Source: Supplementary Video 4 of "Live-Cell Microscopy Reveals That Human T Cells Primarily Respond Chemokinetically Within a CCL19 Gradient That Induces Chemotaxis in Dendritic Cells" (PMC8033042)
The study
The authors use an under-agar assay with live-cell microscopy to study how human monocyte-derived dendritic cells and T cells move in response to the chemokine CCL19, a ligand of the receptor CCR7. Cells go into the middle of three wells (3 mm wide, 2 mm apart) punched in 0.5% agar and can move under the agar.

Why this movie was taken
It shows T cells alone, with 100 ng CCL19 added to one outer well so that a gradient forms by diffusion. Companion movies show T cells in uniform CCL19, or together with dendritic cells. The T cells were polyclonally expanded from human blood and labelled with a fluorescent cell dye (red here). CCL19 itself is not visible, and the side it comes from is not marked. Single panel, 10x objective; scale bar 100 µm. The printed clock runs from 0 H to 6 H; the methods state one image per minute, but the file has 300 frames, so the exact interval is uncertain.

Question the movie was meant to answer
How do T cells move when CCL19 is supplied from one side, in terms of number of moving cells, speed, track straightness and direction?

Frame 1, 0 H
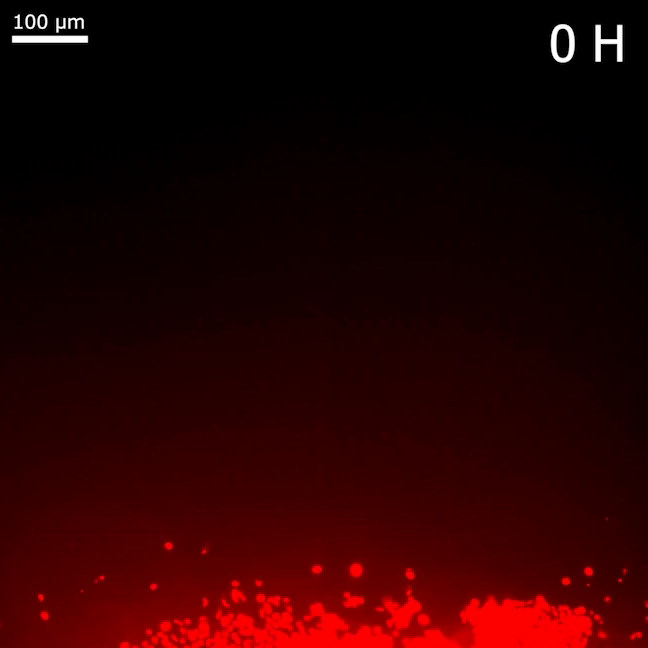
These are human T cells, expanded in culture and dye-labelled, resting at the rim of their loading well beside a thin, confined space under agar. In such confinement, T cells are known to crawl in an amoeboid way: actin pushes out a leading edge, myosin II contracts the rear, and squeezing between agar and substrate gives traction with little need for strong adhesion. CCL19 binding to CCR7 signals through Gi proteins to Rac and actin, and a difference in receptor occupancy across the cell can bias where the front forms. The experiment asks whether a one-sided supply steers the cells (chemotaxis) or mainly makes more of them move, or move faster (chemokinesis). The dose matters: in a microfluidic study, activated human T cells crawled randomly in a 5 nM CCL19 gradient but migrated up a 100 nM one (PMC3064588). Activation and expansion can also alter CCR7 levels, so responsiveness may vary between cells.

At 0 H the population is still a reservoir: cells crowd into merged clusters at the well edge, and only scattered ones lie beyond, within roughly 100 µm. Most of these look round, without an obvious front and tail, suggesting they are not yet polarised, though one frame cannot show motion. The agar farther out is empty. The glow fading into it is probably stray light from the packed cells, not CCL19. In a companion movie of the same assay, a tracer of chemokine-like size spreads in from the side opposite the loading well, so outward is probably also toward CCL19 here, although nothing in this movie marks it.

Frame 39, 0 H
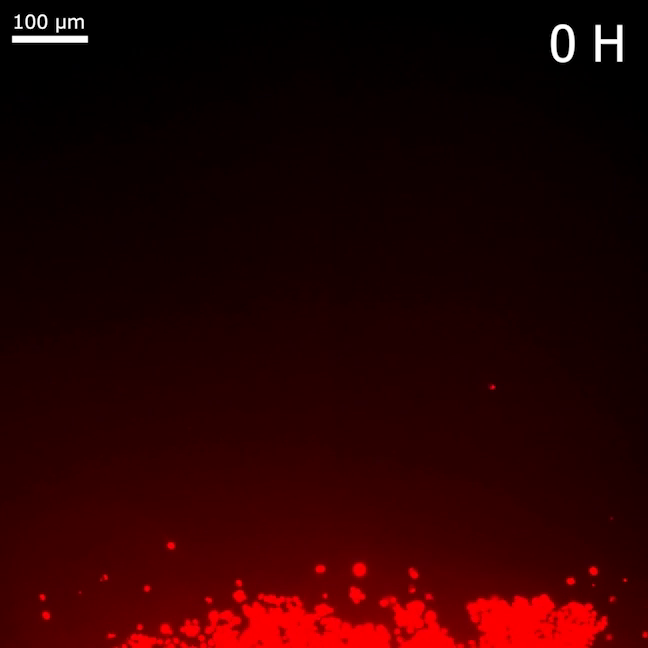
A small minority of T cells has begun to crawl under the agar, while most stay put, so motility is switching on cell by cell rather than as a wave. One cell leaves the rim and travels about 235 µm, fairly straight outward and obliquely before turning more sideways and slowing; with the clock advancing about 1.2 minutes per frame, its run proceeds at about 6–9 µm/min, in the range known for amoeboid T cells. Its persistence suggests a stable actin-rich front and contractile rear, although these are not resolved here. A second cell arcs along the rim, then turns back toward the well and is lost near the clusters. These opposing paths do not yet show steering by CCL19; early on the gradient may still be shallow, and spontaneous crawling is also possible.

The isolated round cells barely move, so they are probably unpolarised, poorly responsive or dying. Meanwhile the rim clusters become slightly denser, probably as cells settle or shuffle out of the well.

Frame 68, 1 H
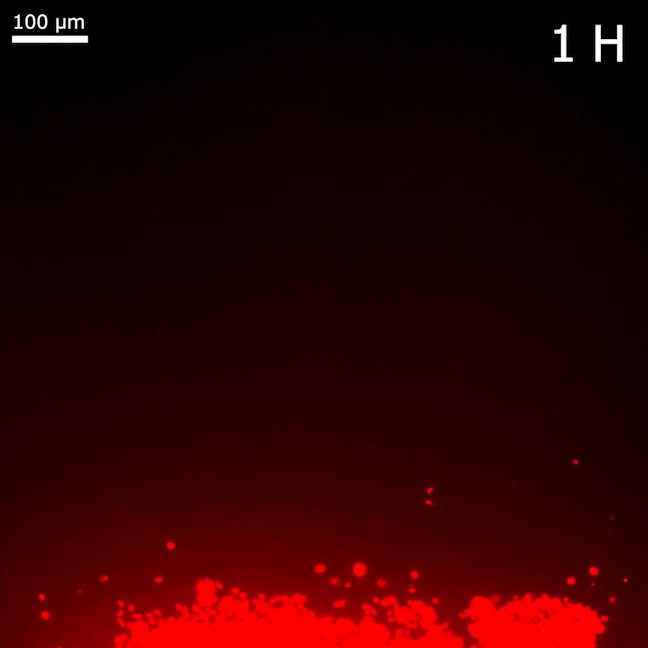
More T cells are becoming motile, but outward travel is not maintained. The leading cell slows, turns sideways, then speeds up and curves back, ending over 100 µm closer to the well. Its late steps of about 50 µm in five frames (roughly 8 µm/min if the frames span six hours evenly) show that its motility machinery still works. Its front has probably reoriented rather than collapsed, so the persistence noted earlier was temporary. A locally weak CCL19 bias, spontaneous turning or falling CCR7 sensitivity could each explain this.

Two more cells crawl out from nearly the same part of the rim and end close together. The follower seems to close the gap as the first slows, although their identities could have swapped. They may share a cue or an easier path under the agar.

The large isolated round cells remain still. Small cells spread among them, and the rim clusters thicken and bulge outward, through further supply from the well and possibly cell–cell adhesion, which is common in activated T cells.

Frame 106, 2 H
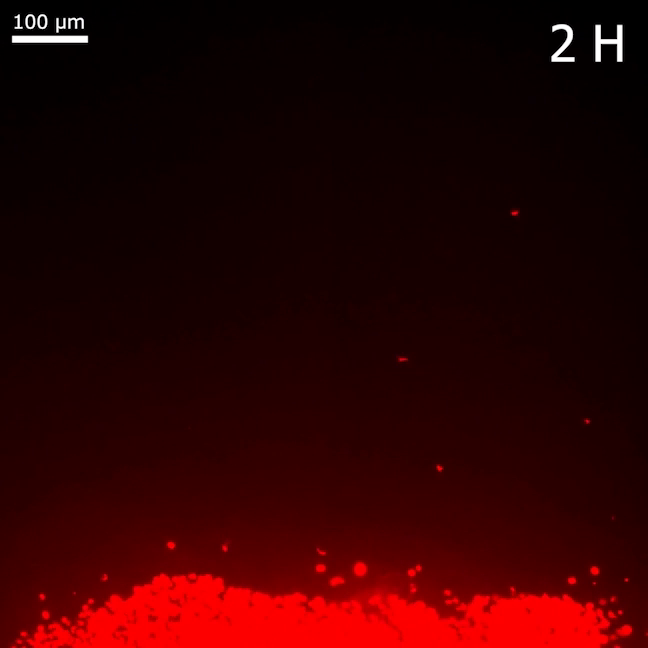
The motile T cells are still few, and they behave very differently from one another. The pair that came out of the rim together splits up, which weakens the idea of a shared cue or path. After detours and a near-stall, one ends nearly 400 µm farther out, and its final run covers roughly 100 µm per six or seven frames (about 15 µm/min if the frames are evenly spaced). The other makes about half that net progress; a swap of identity remains possible. Such stalls and runs probably reflect weakening and renewal of the actin-rich front.

The former leader keeps crawling but loops for about 200 µm, gaining only about 50 µm net, so being motile does not ensure direction. Another cell leaves the rim and heads outward, and two elongated cells appear near the rim, suggesting further recruitment.

Outward spread alone cannot prove chemotaxis, because the cells start crowded on one side. Large round cells stay inert, while the rim clusters expand and merge, probably through supply and adhesion.

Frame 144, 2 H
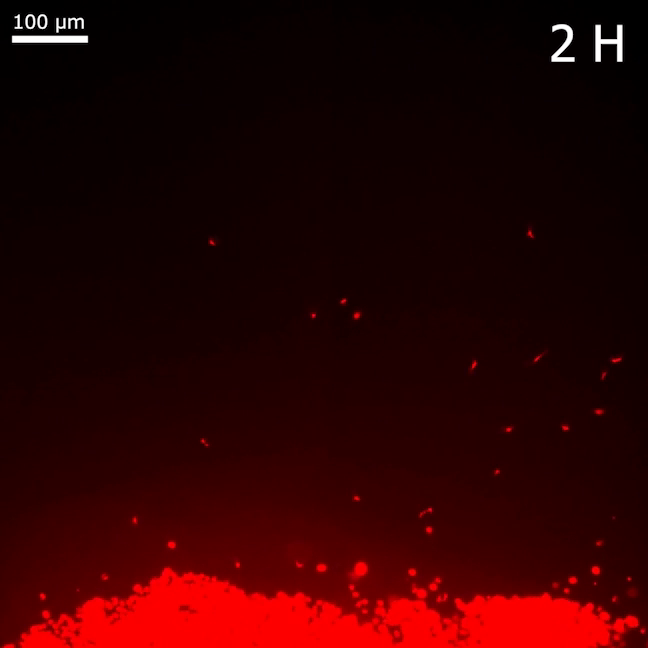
Recruitment of T cells has clearly sped up: about 18 now lie well beyond the rim, against four before, over an interval of roughly 45 minutes. In the companion tracer movie, a molecule of similar size reaches about half of its six-hour level near the loading well by about 2 H, so a rising CCL19 dose at the rim could be polarising more cells. Slow recovery of motility after loading could also explain the delay, and CCL19 need not spread exactly as a tracer does.

The leader keeps advancing, turns sideways and leaves the field nearly 800 µm from the rim, alternating slow stretches of about 6 µm/min with bursts of about 17–20 µm/min; a swap of identity is possible where it passes out of clear view. The cells behind it do not form a front. They are densest on the flank the leader came from, and their elongated bodies point in various directions. One midfield cell crawled in, rounded up and has stayed almost in place for about a dozen frames while others moved around it, so stalling occurs even far from the crowd.

More cells moving, without closely aligned headings, fits chemokinesis at least as well as steering. The large round cells stay inert, and a cleft now separates two rim clusters, so merging was not uniform.

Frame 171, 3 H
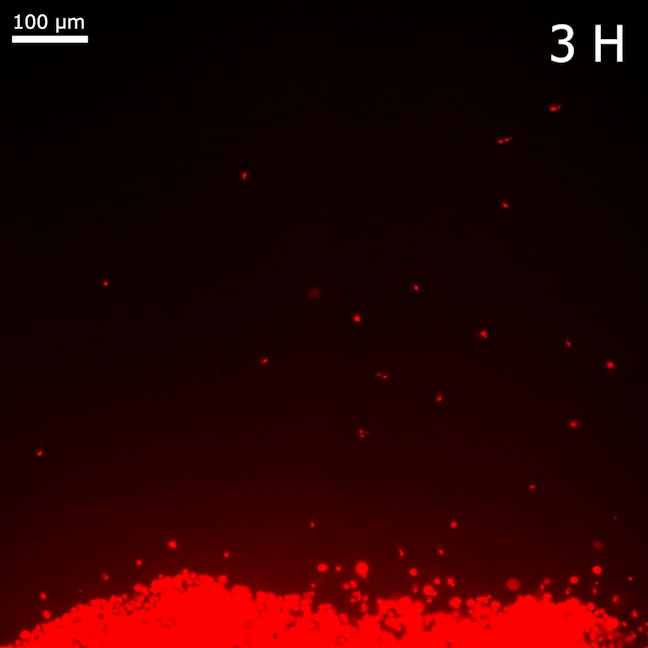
The T cells keep crawling and spread farther, but the motile pool has stopped growing quickly: about 18 to 20 cells still lie well beyond the rim. Newly polarised cells probably replace those that turn back or leave the field, so the earlier jump looks more like a burst than a continuing acceleration.

On the crowded flank, some cells first move back toward the well. Three, as best followed, then run outward close together; two gain roughly 300 µm, about 13–15 µm/min, while the third turns sideways and slows. This is the clearest shared heading so far, consistent with a local CCL19 bias or simply escape from crowding. Elsewhere cells zigzag and spread sideways, so steering is not general.

The stalled midfield cell has now held its place for about 40 frames, close to 50 minutes. A neighbour also stops, then turns dim and blurred, perhaps leaving focus or dying. Gaps open within the central rim clusters, so their cohesion is reversible.

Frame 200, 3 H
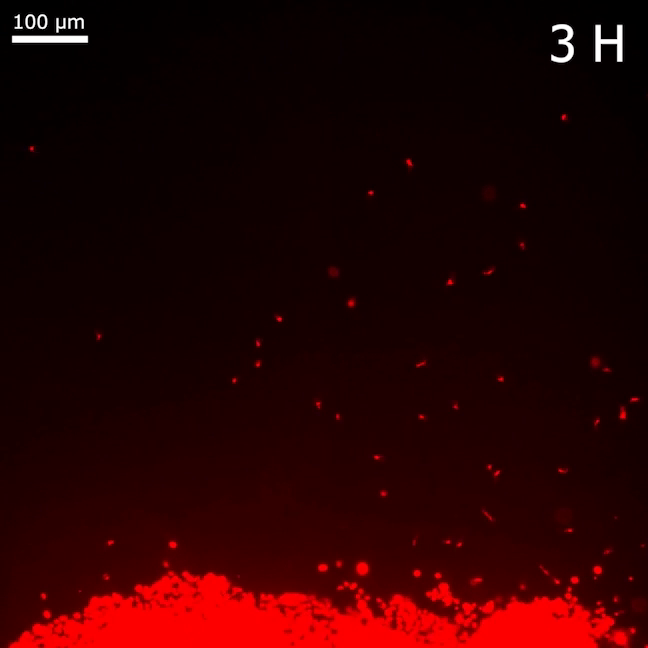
Recruitment picks up again: over about 30 frames the T cells well beyond the rim rise from 18–20 to about 30, so my reading of a single burst was premature. New cells keep leaving the central rim and the crowded flank, several of them elongated, while the large cluster on the other flank releases few. That unevenness suggests readiness to leave is local, perhaps set by looser packing or CCR7 levels, with rising CCL19 as one possible trigger.

The crawling cells do lean outward: about two to three outward moves occur for each inward one, while sideways moves are balanced. The heading is not shared by all, however. Some cells run far out and leave the field, but two distant ones, as best followed, go outward and then fall back about 40–55 µm within two to four frames. Others drift sideways into a loose file in the emptier area. A lean of this size is expected when cells enter from one crowded side, and CCL19 could add to it, so more movers with reversible headings still favours chemokinesis over strong steering.

The stalled midfield cell has shifted only about 20 µm. Two more cells far from the rim stop and blur in place, so individual cells drop out while recruitment continues; loss of focus or death remain possible.

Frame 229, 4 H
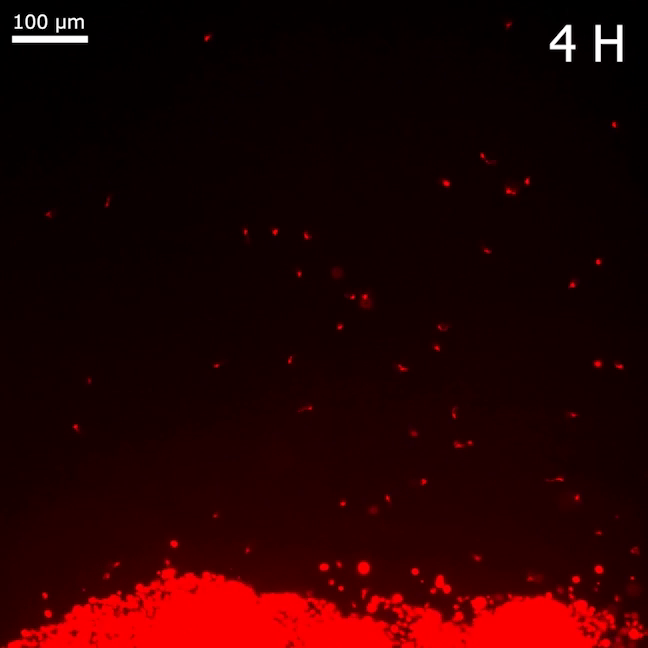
Recruitment continues, with roughly 40 T cells now well beyond the rim against about 30, but close alignment remains brief. About a dozen cells gather some 150–200 µm outside the central rim, several drawn out into elongated shapes. Over the next nine or so frames, about 11 minutes, the group's centre moves roughly 70–90 µm outward (about 6–8 µm/min) as it loosens. Individual identities are uncertain. The group then scatters, and one adjacent pair holds its place for about ten frames. A local CCL19 bias, crowding or near-synchronous release could each explain this pulse. Its rapid loss of alignment argues against strong, sustained steering. The loose file in the emptier area also breaks up.

The long-stalled midfield cell has become dim and blurred, as best followed, while another passes beside it, so lasting arrest can precede this change. But a blurred cell on the crowded flank appears sharp again in place, so blurring need not mean death and may reflect lifting out of focus.

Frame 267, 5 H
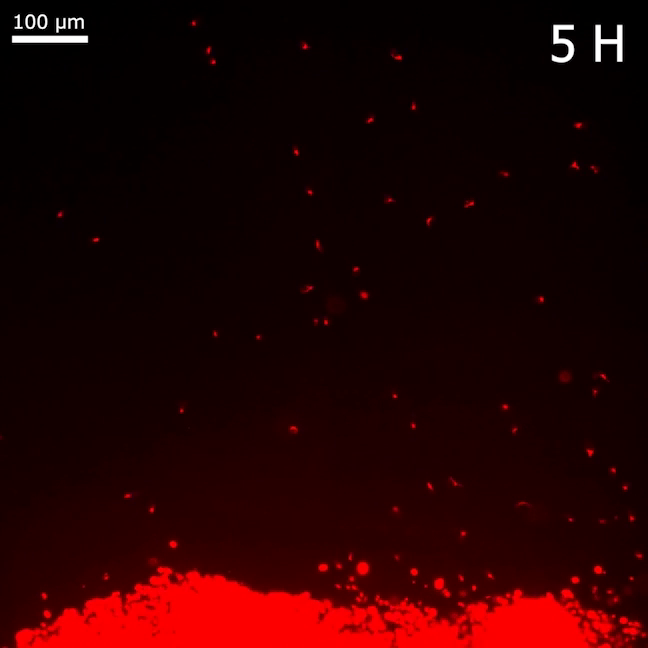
The T cells are now spreading outward more than they are growing in number. Roughly 45–50 lie well beyond the rim, against about 40, but those in the farthest third have about doubled. New release probably only slightly outpaces loss. Outward moves still outnumber inward ones by about two to one, with cells constantly turning. Such a lean fits persistent random crawling away from a crowded source, so CCL19 steering is still not required, though a weak contribution cannot be ruled out.

Another brief grouping appears: five cells gather about 200 µm outside the central rim. Within about six frames, three cells, probably from this group, lie some 80–100 µm farther out (roughly 11–14 µm/min). One of those left behind then holds its place for about a dozen frames as neighbours leave, so nearby cells with presumably similar CCL19 behave differently. Receptor level or polarity state may explain this.

A blurred midfield cell seems to sharpen again in place, though a newcomer could have replaced it, favouring a change of focus over death. The large round rim cells stay inert.

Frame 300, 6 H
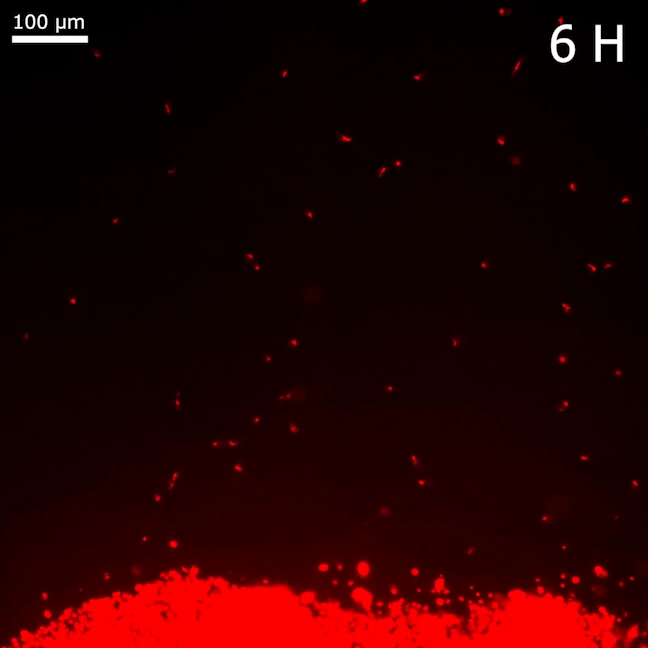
The mobile T-cell pool has levelled off, fluctuating around 40–50 cells well beyond the rim, so new release now roughly balances loss and return. The supply has shifted, however. The large cluster that earlier released few cells now has about a dozen outside it, several elongated or paired. At least some appear at its edge midway through the interval; two, as best followed, advance roughly 70–85 µm in six frames (about 10–12 µm/min), then gain less ground. This delayed release suggests a local limit, such as packing or slow polarisation, rather than permanent unresponsiveness. Rising CCL19 could contribute. One midfield cell holds its place throughout as others pass, while cells elsewhere still point in mixed directions.

The outward lean weakens as cells fill the field: outward moves now exceed inward ones by only about 1.3–1.6 to one. In the companion tracer movie a clear slope still crosses the field at this time, so a strongly guided population should have kept its heading, if CCL19 behaves like the tracer. Falling CCR7 sensitivity could also weaken the lean, because CCL19 is known to desensitise and internalise its receptor (PMC3064588). By 6 H, far more T cells crawl than at the start, at broadly similar speeds. That favours chemokinesis over strong steering, but the lack of an untreated T-cell comparison leaves weak chemotaxis, or CCL19-independent spread, possible.

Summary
T cells under agar probably crawl by amoeboid motion: in other work, actin drives the front, myosin II contracts the rear, and confinement gives traction. CCL19 acting on CCR7 can feed this machinery through Gi and Rac, but none of these molecules is visible here. At 0 H almost all cells sit packed at the well rim, and only a few then start crawling. By 1 H about three travel beyond the rim. During the 2 H period the number well beyond it jumps from 4 to about 18. It reaches about 30 late in the 3 H period and about 40 during 4 H, then fluctuates around 40–50 to 6 H, when release roughly balances loss and return. Crawling cells alternate runs, mostly 5–17 µm/min with brief bursts near 20, with stalls, turns and reversals. Release is uneven along the rim, and one large cluster sheds cells only late. Large round cells at the rim stay inert throughout.

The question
The movie answers this partly. Number is clearest: movers rise from very few (0–1 H) to many (3–6 H). In the companion movie with uniform CCL19, T cells are already spread well under the agar by 2 H, so the slower start here fits waiting for CCL19 to arrive; a tracer in the same assay reaches about half its final level near the loading well by about 2 H. Loading differences could also explain this. Speed of moving cells has a median near 10 µm/min from 2 H on, with no further rise, and about 9 in uniform CCL19. Straightness is mixed: over about 18 minutes net distance is some 55–65% of path length, much as in uniform CCL19. Direction shows a weak outward lean, about two outward moves per inward one from 2 to 5 H, falling to about 1.3–1.6 by 6 H. Outward is probably toward CCL19, judging by the tracer movie. Uniform CCL19 gives a similar or slightly smaller lean that also fades, so one-sided entry of cells explains much of it. This favours chemokinesis over strong steering, but weak chemotaxis cannot be excluded, and without an untreated T-cell movie neither can CCL19-independent spread. Dose may matter: activated T cells ignored a 5 nM CCL19 gradient but followed a 100 nM one (PMC3064588), and dextran only approximates CCL19 spread (in collagen, PMC9234131).

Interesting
1. T cells leave the rim unevenly, and one flank's cluster sheds cells only late (compare 3 and 6 H). Packing, adhesion or CCR7 level may gate release. I am fairly sure of the pattern, not the cause. Varying cell density, blocking LFA-1 and sorting by CCR7 would test it.

2. Crawling T cells often appear as close pairs or brief groups, most clearly at 4 and 6 H. They could be following paths, adhering, or sister cells; some pairs might be one stretched cell. Confidence is moderate for grouping, low for meaning. A nuclear dye, mixing two differently dyed populations, and comparing spacing with simulated random walkers would help.

3. Some T cells stop far from the rim, and some of these turn blurred in place; a few seem to sharpen again. One crawled in during 2 H, rounded up and then shifted only about 20 µm in over an hour. They may lift into the agar, round up or die. I am confident of the arrest, unsure of its cause. Z-stacks with a death dye and a calcium reporter would separate these.

